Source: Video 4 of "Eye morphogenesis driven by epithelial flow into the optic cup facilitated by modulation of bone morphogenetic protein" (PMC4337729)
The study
The authors film living zebrafish embryos to follow how the early eye changes from a two-layered, oval optic vesicle (one layer facing the developing lens, one facing away from it) to a hemispheric optic cup, and test what BMP signalling does in this process.

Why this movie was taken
It is the control recording with labelled nuclei, used to follow cell positions in the forming eye. Embryos of the rx2::GFPcaax line (membrane GFP in retinal stem and progenitor cells) were injected at the 1-8 cell stage with H2BGFP RNA, which labels nuclei mosaically. Both labels are green, so nuclei and any membrane signal share one colour; not every cell is labelled, and brightness differs between cells. Single panel, dorsal view, one optical section from a 3D time-lapse of an anaesthetised embryo in agarose. Imaging starts at 16.5 hours post fertilization, one frame every 10 min, 100 frames. No clock or scale bar is visible in the frames supplied.

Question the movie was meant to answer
How do cells in the layers of the optic vesicle move, if at all, while the optic cup forms?

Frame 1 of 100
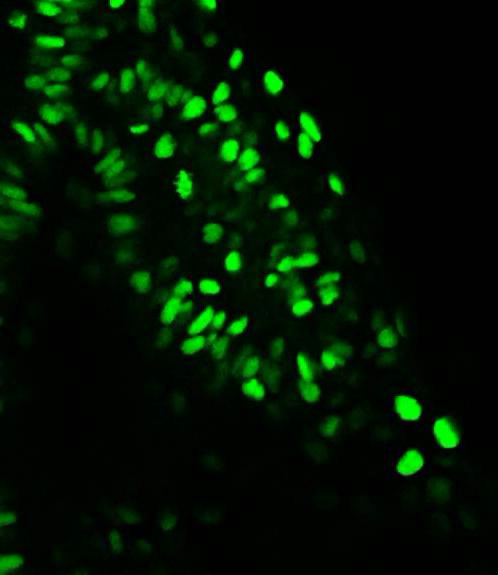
The forming eye is still an early optic vesicle at 16.5 hpf: a flattened epithelial pouch growing out of the forebrain, whose elongated neuroepithelium lies toward the midline. In zebrafish generally, one vesicle layer faces the lens-forming surface ectoderm and the other faces away, with their apical sides meeting at a narrow lumen. The lens-facing layer becomes neural retina, and part of the outer layer becomes pigment epithelium. The open question is whether the remaining lens-averted cells stay put while the cup bends, or travel around its rim into the lens-facing layer; mosaic H2B-GFP lets nuclei stand in for cell positions.

Here the labelled nuclei form a broad, elongated field with no cup-shaped hollow and no rounded lens that I can identify. Many are spindle-shaped, as expected in a pseudostratified epithelium, where tall, thin cells hold nuclei at different depths. The sparser nuclei along the outer flank probably belong to surface ectoderm. The tissue is proliferating: one cell inside the vesicle has condensed its chromatin into a ragged-edged bar, most likely a metaphase plate seen edge-on, probably near the lumen, where neuroepithelial cells usually divide. Membrane rx2 signal is not evident, so layer boundaries must be inferred from nuclei, and one frame cannot show movement.

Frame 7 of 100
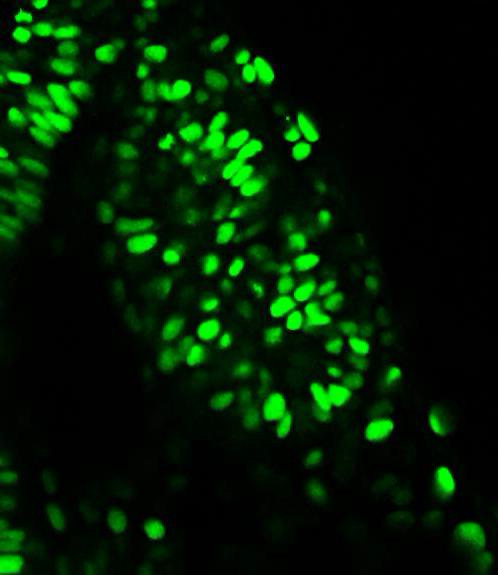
Over this first hour the optic vesicle keeps proliferating and stands more clearly apart from the brain, but it has not begun to cup. The nucleus-poor gap between brain neuroepithelium and vesicle now reaches further along the vesicle's inner side, consistent with the connection narrowing toward an optic stalk, though a slight change of optical section could contribute.

Within the lens-facing side, bright nuclei come to lie as parallel ovals, their long axes pointing roughly toward the surface. This suggests tall, packed neuroepithelial cells elongated apicobasally. Other cells condense their chromatin at successive times, including one in the vesicle's interior that rounds up and then forms a bar-like plate, supporting apical division near the lumen. An outer-flank nucleus also briefly turns ragged, probably dividing.

The large, sparse nuclei outside the vesicle shift along its flank and are probably superficial epithelial cells. I cannot yet follow any lens-averted cell around the rim; mitosis, nuclear migration and drift all reshuffle labelled nuclei at this interval.

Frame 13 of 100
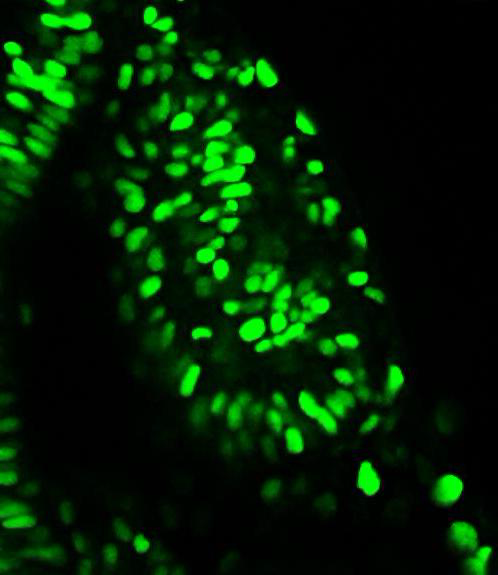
The optic vesicle is sorting into recognisable layers and is perhaps just starting to bend. A single curved file of nuclei now borders the brain-facing side, probably the lens-averted layer. A sparser zone separates it from the crowded lens-facing nuclei, and mitoses repeatedly appear there: several cells condense ragged chromatin almost together early in the hour, with compact bars or small paired nuclei soon after. This strengthens the earlier reading that the lumen runs here, where apical divisions occur.

In the lens-facing layer, one group of parallel nuclei turns from oblique to nearly transverse, while those at the free, probably posterior, end fan around it. Epithelial cells there seem to be aligning radially around a rim that joins the two layers. Nuclei along the outer flank become more numerous, perhaps surface ectoderm beginning to form lens placode, although a shift in optical section could also reveal them.

The file and rim look continuous, providing a possible route between layers, but I cannot yet trace a cell along it.

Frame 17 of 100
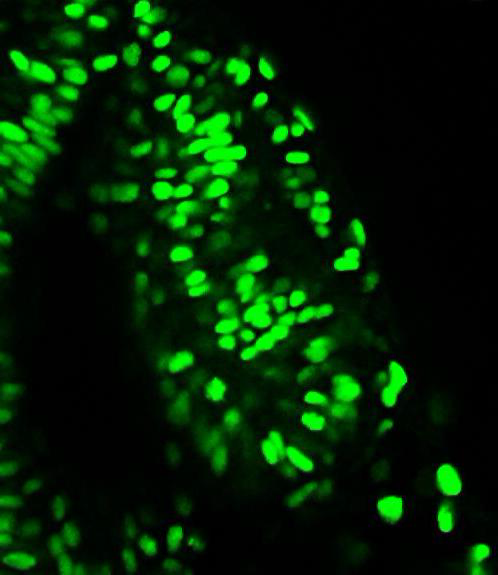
The lens-facing layer appears to be starting to hollow, an early sign of cupping. Two groups of its aligned nuclei now angle around a shallow recess, with those between them lying deeper toward the brain. Their outer ends border a widening nucleus-poor zone, probably the basal parts of retinal cells beneath the lens placode. In zebrafish generally, basal constriction helps bend this epithelium and is strongest at about 19-20 hpf [PMC5110244], but nuclei alone cannot show it here.

Along the facing surface, nuclei accumulate several deep, strengthening the case for a thickening lens placode. The brain-facing file dims and, as a group, shifts toward the posterior rim by about one and a half nuclear lengths in 40 minutes, while lens-facing nuclei move mainly brainward and a superficial nucleus stays put. This hints that lens-averted cells are already heading for the rim, though individual nuclei are too dim to follow and a focal shift could also thin the file.

Divisions continue: one interior nucleus condenses raggedly within 10 minutes and probably yields a nearby pair, while another condenses in the brain-facing layer toward the posterior end.

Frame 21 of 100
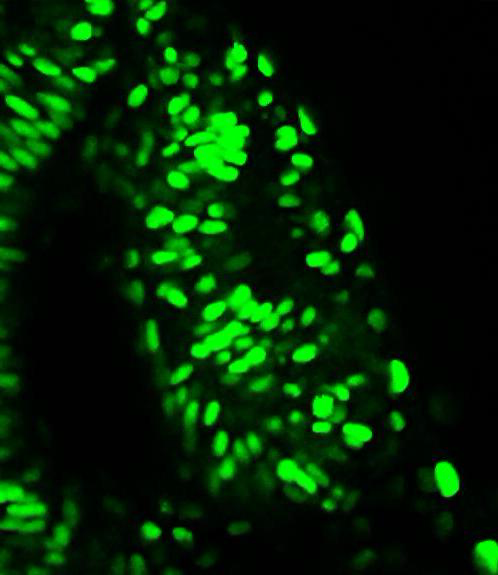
The lens-facing retinal layer keeps hollowing, and behind it lens-averted cells now move clearly toward the posterior rim. Nuclei between the two aligned groups remain deep, while the outermost nuclei of the posterior group retreat from the placode, widening the nucleus-poor basal zone. Probably the retinal cells' basal ends are narrowing and displacing nuclei apically, although interkinetic migration could contribute.

On the brain-facing side, the ragged mitotic cell noted earlier appears to have divided within 10 minutes. Its two probable daughters then shift steadily toward the posterior rim over the next half hour, by about one nuclear length, becoming elongated, while the nearby surface nuclei barely move. This argues against whole-embryo drift and strengthens the case that lens-averted cells are travelling rimward, but neither daughter has entered the lens-facing layer.

A few elongated nuclei along the brain-facing border lie parallel to it, consistent with cells flattening there, perhaps future pigment epithelium. Near the posterior rim, further cells condense chromatin, so division continues alongside this movement.

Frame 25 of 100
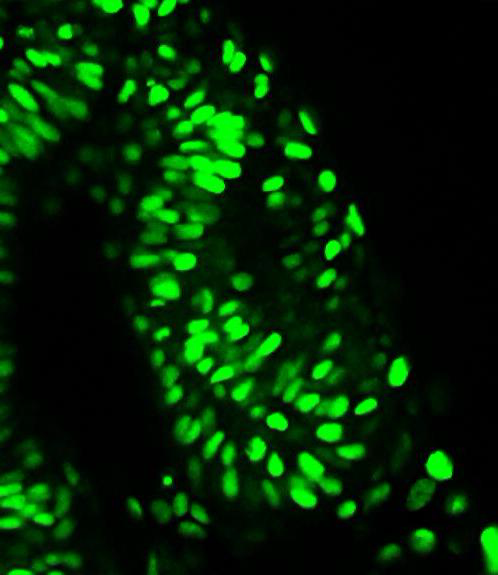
The retinal layer is bending into a clearer cup, and its rim is becoming a hairpin between two epithelial layers. Nuclei at the base of the recess shift further brainward while several superficial nuclei barely move, and some lens-placode nuclei now sit inward, toward the hollow.

Behind the recess, only faint, scattered nuclei remain of the lens-averted layer; closer to the posterior rim its file persists, separated from the lens-facing nuclei by a narrow gap, probably the lumen. Nuclei then fan radially around the rim. Thinning at the back with cells still crowded at the rim fits rimward flow, as do a few file nuclei edging posteriorly, but flattening or focal change could also thin the layer, and I still cannot follow a nucleus across.

Division continues: one swollen cell at the brainward side of the retinal layer becomes a probable pair, a neighbour condenses, and a nucleus near the rim turns ragged. Mitosis thus adds cells during bending, complicating tracking.

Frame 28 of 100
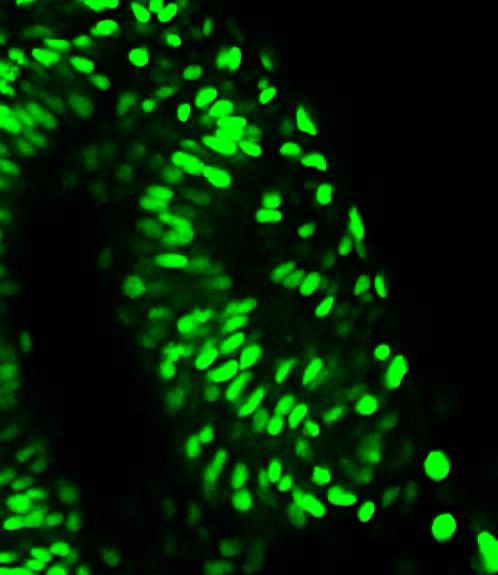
The two layers near the posterior rim are now moving apart along different paths: lens-averted cells advance rimward while their lens-facing neighbours draw back toward the brain. Behind the rim, the brain-facing file edges posteriorly as a group by about one nuclear length over these 30 minutes, whereas bright nuclei just across the gap shift by roughly half that, mainly brainward and into the deepening retinal layer. Drift cannot move neighbouring layers in different directions, so this strengthens the case for epithelial flow combined with bending. The file's trailing part, behind the recess, dims and empties further, as expected if cells leave, though flattening or focal change could contribute. Still, no nucleus can be traced into the lens-facing layer.

Rim cells keep dividing: one condenses into a ragged mass within 10 minutes and probably gives two small daughter nuclei 10 minutes later. Another cell condenses at the retinal layer's brainward edge, consistent with apical mitosis.

More elongated nuclei now line the inner side of the lens placode while overlying superficial nuclei hardly move, suggesting that the placode is deepening into the cup.

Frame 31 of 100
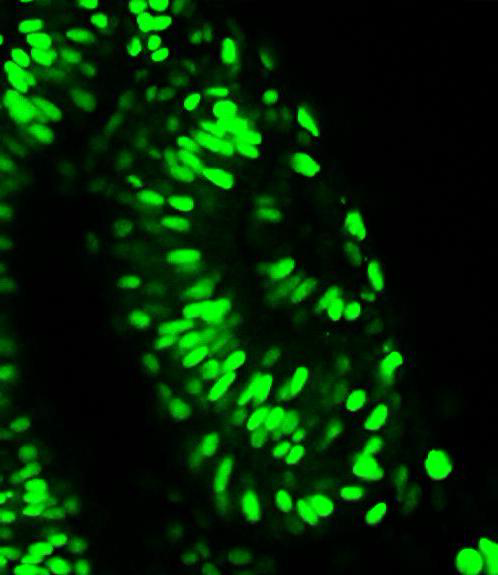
The posterior rim keeps behaving as a moving hinge: over these 30 minutes the lens-averted nuclei near it advance together by about another nuclear length, while the large superficial nuclei outside the eye stay put. This extends the case for rimward epithelial flow, though still no labelled cell can be followed around the bend. Bright nuclei also appear at the posterior lip close to the surface, where only blurred ones lay before; they could be arriving rim cells or nuclei rising into the optical section.

Across the narrow gap, lens-facing nuclei move the other way, brainward and away from the lip, by roughly half to one nuclear length. This deepens the cup and enlarges the nucleus-poor basal zone, probably through continued basal narrowing, and it also makes room behind them for cells arriving from the rim. Along the brain-facing edge only a sparse row of nuclei remains.

In the lens, one nucleus enlarges and becomes irregular, then a small cluster occupies its place, possibly a division, though overlapping neighbours could look similar.

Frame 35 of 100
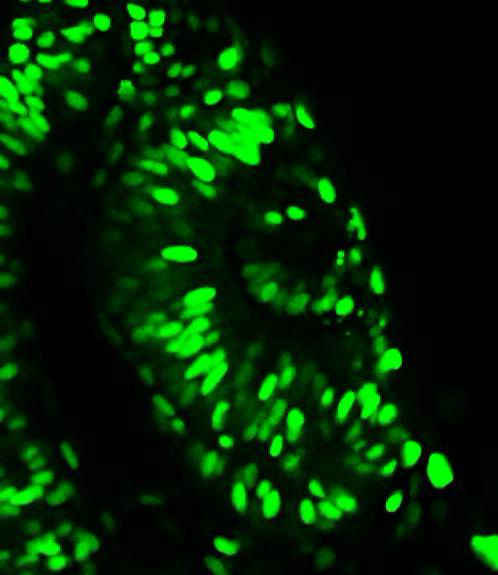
The lens is rounding up inside the cup while the lens-averted layer keeps moving toward the posterior rim. Lens nuclei now curve around a nucleus-poor centre, and a dark cleft follows the bowed retinal surface. One lens cell condenses into a ragged mass, then is replaced within 10 minutes by two compact bodies that become oval, most likely daughters. Small bright fragments accumulate between lens and surface ectoderm; they are probably dying cells' nuclei, perhaps linked to lens separation, although division debris is possible.

At the back of the rim, the file of lens-averted nuclei shifts together toward the lip, while large superficial nuclei nearby hardly move, again favouring tissue flow over drift. Near the lip, on the lens side, more elongated nuclei now point toward the lens. This would fit cells joining the retinal layer, but rapid reshuffling and focal changes prevent me following one across. Behind the recess, few outer nuclei remain, some lying parallel to the eye's edge, as expected of flattening cells.

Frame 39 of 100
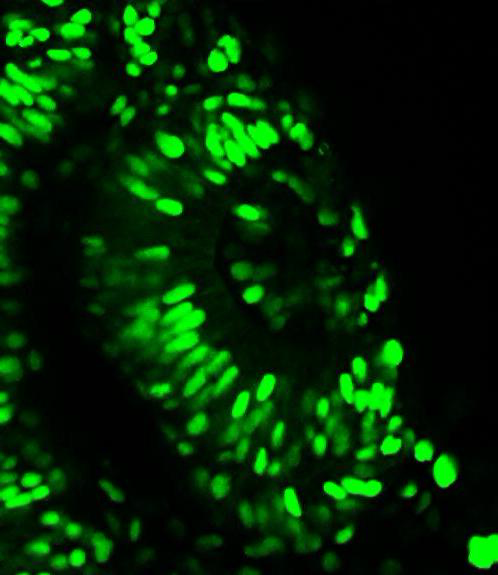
The two retinal layers now visibly move in opposite directions near the posterior rim, the strongest evidence yet for flow around it. A trio of bright lens-averted nuclei advances together toward the lip over these 40 minutes, fastest in the first 20 to 30. Across the gap, elongated lens-facing nuclei shift away from the lip and deeper into the cup by more than a nuclear length. Large superficial nuclei nearby barely move, so drift cannot explain both. Bright nuclei just inside the lip also move cupward, and others crowd in behind them, as expected if rim cells are feeding the retina. The turn itself remains untraced: the trio has not yet rounded the lip.

One cell at the retina's brainward edge condenses raggedly and probably becomes a close pair 10 minutes later, so division continues during flow. Most bright fragments beside the lens disappear, perhaps cleared by neighbours or lost from the section.

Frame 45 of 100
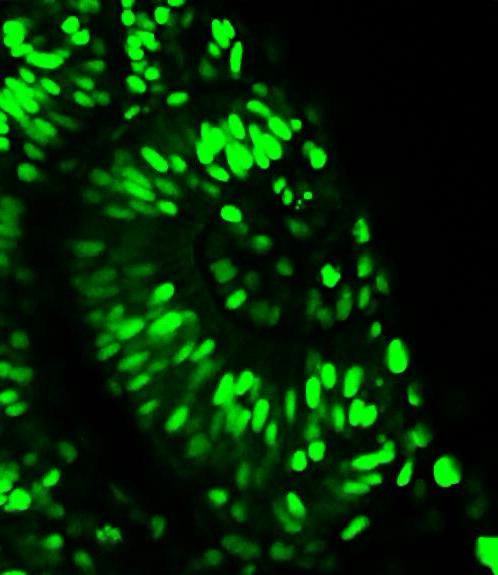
The posterior rim is now feeding the retina more convincingly. Two elongated nuclei that began just inside the lip move step by step away from it and deeper into the cup over this hour, while the large superficial nucleus beside them barely shifts. The tight cluster behind them opens into parallel, radially aligned nuclei, as expected if arriving cells take up the columnar retinal arrangement. On the lens-averted side, nuclei nearest the lip edge surfaceward while one farther back stays nearly still, so flow is uneven. Crowding blurs the earlier trio's identities, leaving the turn itself untraced.

Cells divide on the way: at the apical side near the rim, one nucleus rounds, then compact bodies appear within 10 minutes and become two round nuclei, probably daughters.

The lens fills with nuclei and its boundary bows farther brainward, fitting growth into the deepening cup, though focus may add nuclei. A bright, irregular lens nucleus persists about 50 minutes, unusually long for a single mitosis. Fresh fragments at the lens's anterior edge probably reflect cell death.

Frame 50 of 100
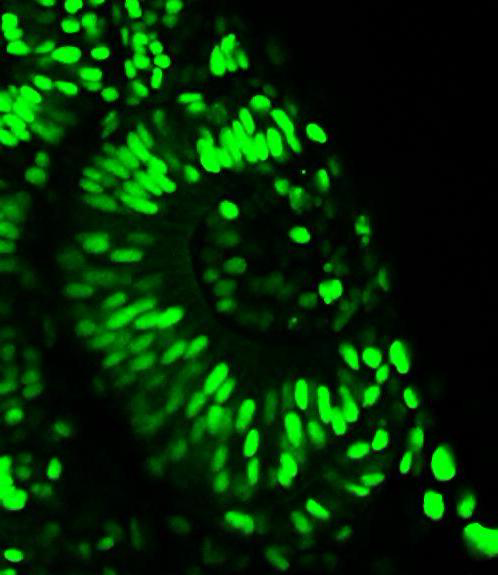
The retina is taking up cells through the posterior rim as a stream. A trio of bright elongated nuclei moves steadily away from the lip, deeper into the cup and apically, with a bright pair following. The adjacent large superficial nucleus stays put, ruling out drift. The apical daughters move the same way and elongate, so newborn cells join the flow.

Behind them, the lens-averted file advances more slowly. Two overlapping nuclei near the lip draw apart as the leader edges surfaceward around the bend. This is the closest view yet of the turn, although no nucleus completes it. Two nuclei appearing beside the superficial one 30 minutes in probably enter from another depth; they may be rim or surface cells.

The anterior retinal nuclei also pack into tighter parallel rows, though focus may contribute. In the lens, the irregular nucleus has now lasted about 100 minutes, making ordinary mitosis unlikely; arrest, death or overlap fits better. Fragments persisting at the lens's posterior edge for about 30 minutes suggest another dying cell.

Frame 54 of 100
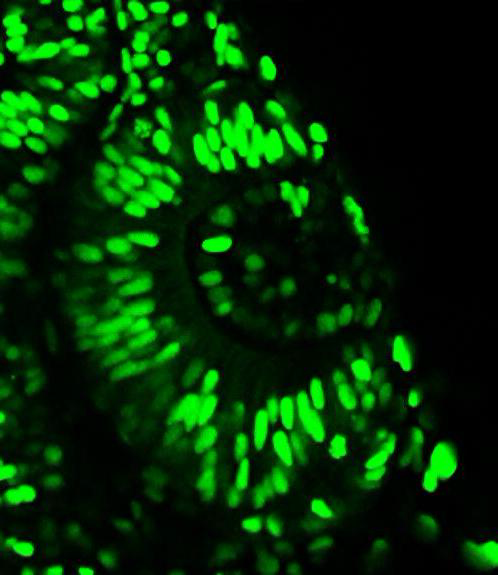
The posterior rim keeps turning lens-averted cells toward the retina, and part of the turn now shows. The flattened nuclei at the bend edge surfaceward by most of a nuclear length and tilt from parallel with the outer layer to oblique, as expected of cells starting around a hinge. Ahead of them, the two nuclei that had drawn apart at the lip move steadily cupward for about 30 minutes while the adjacent superficial nucleus barely shifts. The one lying deeper in the eye then stops, rounds and condenses raggedly, so a cell probably enters mitosis during its passage. In zebrafish generally, cells can divide during rim involution [PMC5380436]; part of this inward step could also be the nucleus moving to the apical side to divide. The nuclei still at the bend have not yet reached the lens-facing layer.

Further in, retinal nuclei straighten into a parallel palisade along the basal zone, fitting integration of arriving cells. At the apical side, a swollen nucleus becomes lobed and then probably two dimmer daughters.

In the lens, the long-lived irregular nucleus vanishes, leaving small fragments, which favours death over arrest, though focus may contribute. Upright nuclei now line the lens's posterior edge, probably a developing epithelial border.

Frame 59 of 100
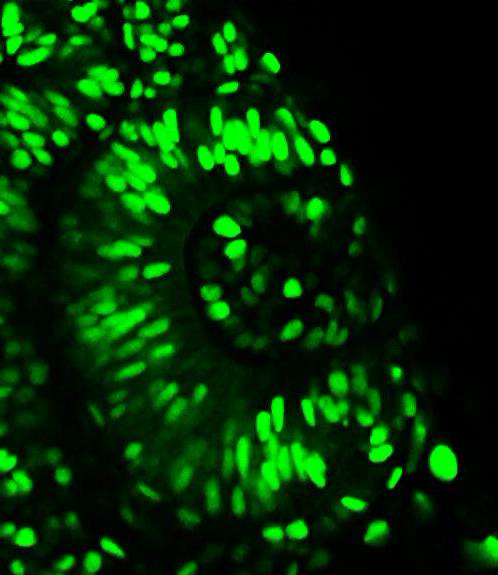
The posterior rim keeps feeding the retina, now through division as well as movement. The condensed cell just inside the lip splits within 10 minutes into two compact bodies, confirming the suspected mitosis. The inner daughter closes against the neighbouring retinal nuclei and enlarges again, so at least one newborn cell appears to join the lens-facing layer; the other fades among the rim nuclei.

Behind the bend, an elongated lens-averted nucleus slides steadily rimward throughout these 50 minutes, by more than a nuclear length, while the large superficial nucleus holds still, so the outer layer is still supplying cells. The bend nuclei creep surfaceward by roughly half a nuclear length and become rounder and more transverse, as expected of cells pivoting around a hinge. Across the gap, retinal nuclei shift cupward for about 40 minutes, then nearly stall. The bend nuclei have not yet lined up with the lens-facing layer, so the turn is still incomplete.

Surface ectoderm divides too: one cell over the anterior lens forms a ragged bar, then two separated bodies. Brainward lens nuclei become rounder, possibly early fibre differentiation or a changed section.

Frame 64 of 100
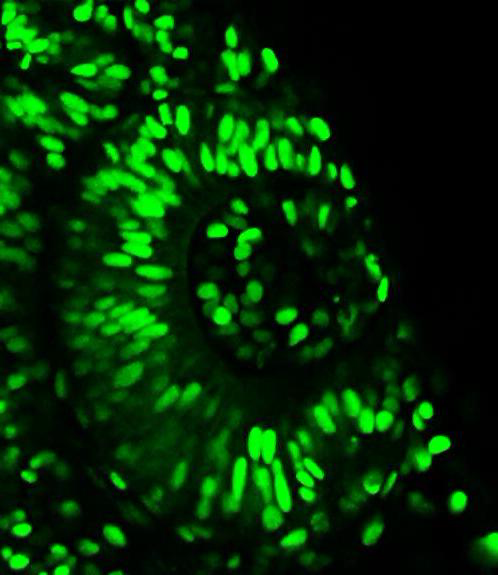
Cells now appear to complete the turn around the posterior rim. The two nuclei that sat obliquely at the bend move surfaceward and inward by about one nuclear length over these 50 minutes, and by the end stand in line with the arc of lens-facing nuclei. They overlap neighbours on the way, so their identity is probable rather than certain, but manual tracks in the study's companion Video 5, from this same recording, follow lens-averted nuclei along the same path into the lens-facing layer. Behind them, the lens-averted nuclei blur and overlap, so their speed cannot be read here. A thin nucleus outside the bend hardly moves; it lies outside the turning file and is probably periocular mesenchyme or flattened pigment epithelium.

The retina also grows locally: in the lens-facing layer, a bright nucleus edges apically, condenses raggedly by 20 minutes and becomes two elongated bodies 10 minutes later. Neighbouring retinal nuclei shift apically, from inflow, interkinetic migration or both.

The large superficial nucleus that served as a fixed reference condenses, then splits within 10 minutes into separating daughters. Late fragments in the superficial posterior lens suggest further cell death.

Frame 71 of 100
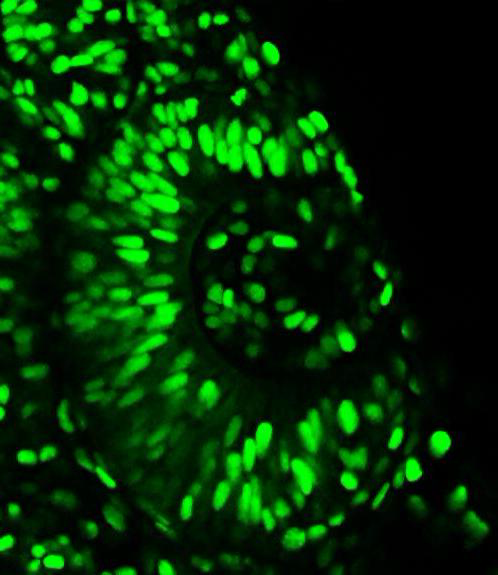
Lens-averted cells are still travelling around the posterior rim, and fast. One nucleus at the outer bend climbs along the rim's outer edge toward the surface, covering about two and a half nuclear lengths in 50 minutes. A second follows the same path from 40 minutes in and advances nearly two nuclear lengths in 30 minutes, its long axis turning upright as it goes. A bright superficial nucleus, probably a daughter of the former reference cell, stays within a small fraction of a nuclear length, so drift cannot explain this. Inside the rim, the retinal nuclei shift cupward and apically and crowd into parallel ranks.

The retina also proliferates as a columnar epithelium. At the apical edge of its anterior part, one cell shows two short, parallel chromatin bars about 50 minutes in, most likely anaphase with the daughters separating along the epithelium. Within 10 minutes their probable nuclei sit in a tight apical row, so both seem to stay in the layer.

Thin nuclei repeatedly outline the back of the eye, parallel to its edge, fitting flattened pigment-epithelium precursors, although periocular mesenchyme could look similar.

In the lens, one of two touching nuclei slides away and elongates, suggesting internal rearrangement, perhaps early fibre differentiation.

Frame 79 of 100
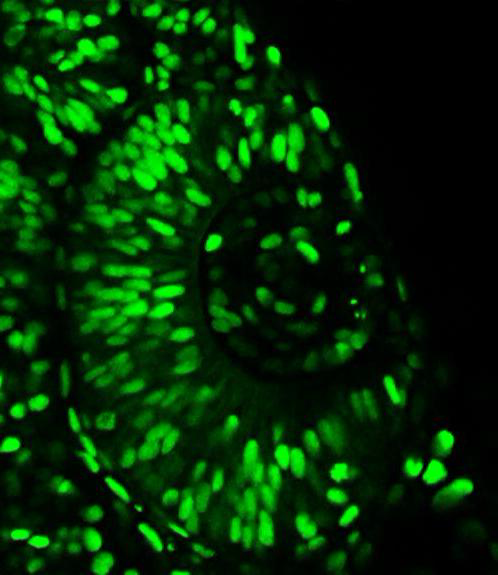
The posterior rim is still receiving lens-averted cells while the retina adds others by division. The second nucleus seen climbing the rim keeps going, upright and narrow, for another two and a half nuclear lengths in about 70 minutes, and stops at the cup's edge beside the lens; another nucleus follows close behind. The superficial nuclei next to them hardly move. These late arrivals halt at the margin rather than moving deeper, where zebrafish generally keep retinal stem cells in the ciliary marginal zone; the study describes its tracked cells in Video 5 as reaching the presumptive zone.

In the anterior retina, a ragged nucleus at the apical edge becomes two parallel chromatin bars within 10 minutes, and a condensed cell beside it follows 10 minutes later. As in the previous interval, the daughters of the clear anaphase separate along the epithelium, which would widen the sheet. One nucleus settles against the basal zone facing the lens for about 30 minutes, through interkinetic migration or, more speculatively, early neuronal differentiation.

Behind the posterior retina, elongated nuclei form a more continuous chain parallel to the eye's edge, strengthening the case for spreading pigment-epithelium precursors. In the anterior lens, a ragged mass becomes two compact bodies within 10 minutes, probably daughters, and irregular superficial nuclei leave small dots, suggesting cell death.

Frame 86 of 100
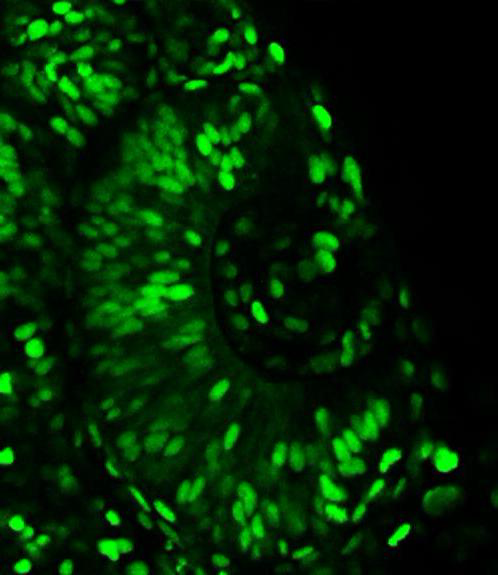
The cup-shaped retina now ends at a clearer inner margin on its anterior side. A row of radially arranged nuclei links it toward the surface at first, but within 40 minutes a nucleus-poor gap interrupts that row next to the lens. The gap persists while the nearest retinal nuclei curve around its edge. This may be a fissure margin coming into view, since in zebrafish the optic fissure is not yet fused at about this age [PMC6367446], but the section is evidently shifting too, so I cannot say tissue is parting.

Proliferation continues at both rims. Beside the posterior rim, two short parallel bars, most likely an anaphase, lie at the apical side of the retina at the outset. At the anterior margin, lobed, bright chromatin becomes a large, ragged sphere within 20 minutes, probably prometaphase, and is later replaced by a smaller oval, though I do not see the split.

Thin nuclei now also line up outside the posterior rim, nearer the lip than before, as expected if pigment epithelium spreads up behind the cells that have turned inward. Bright parallel retinal nuclei appear there mostly in the last 20 minutes; with anterior nuclei blurring abruptly and lens nuclei changing together, a new depth explains those better than a burst of inflow. The superficial lens fragments disappear, through clearance or loss from the section.

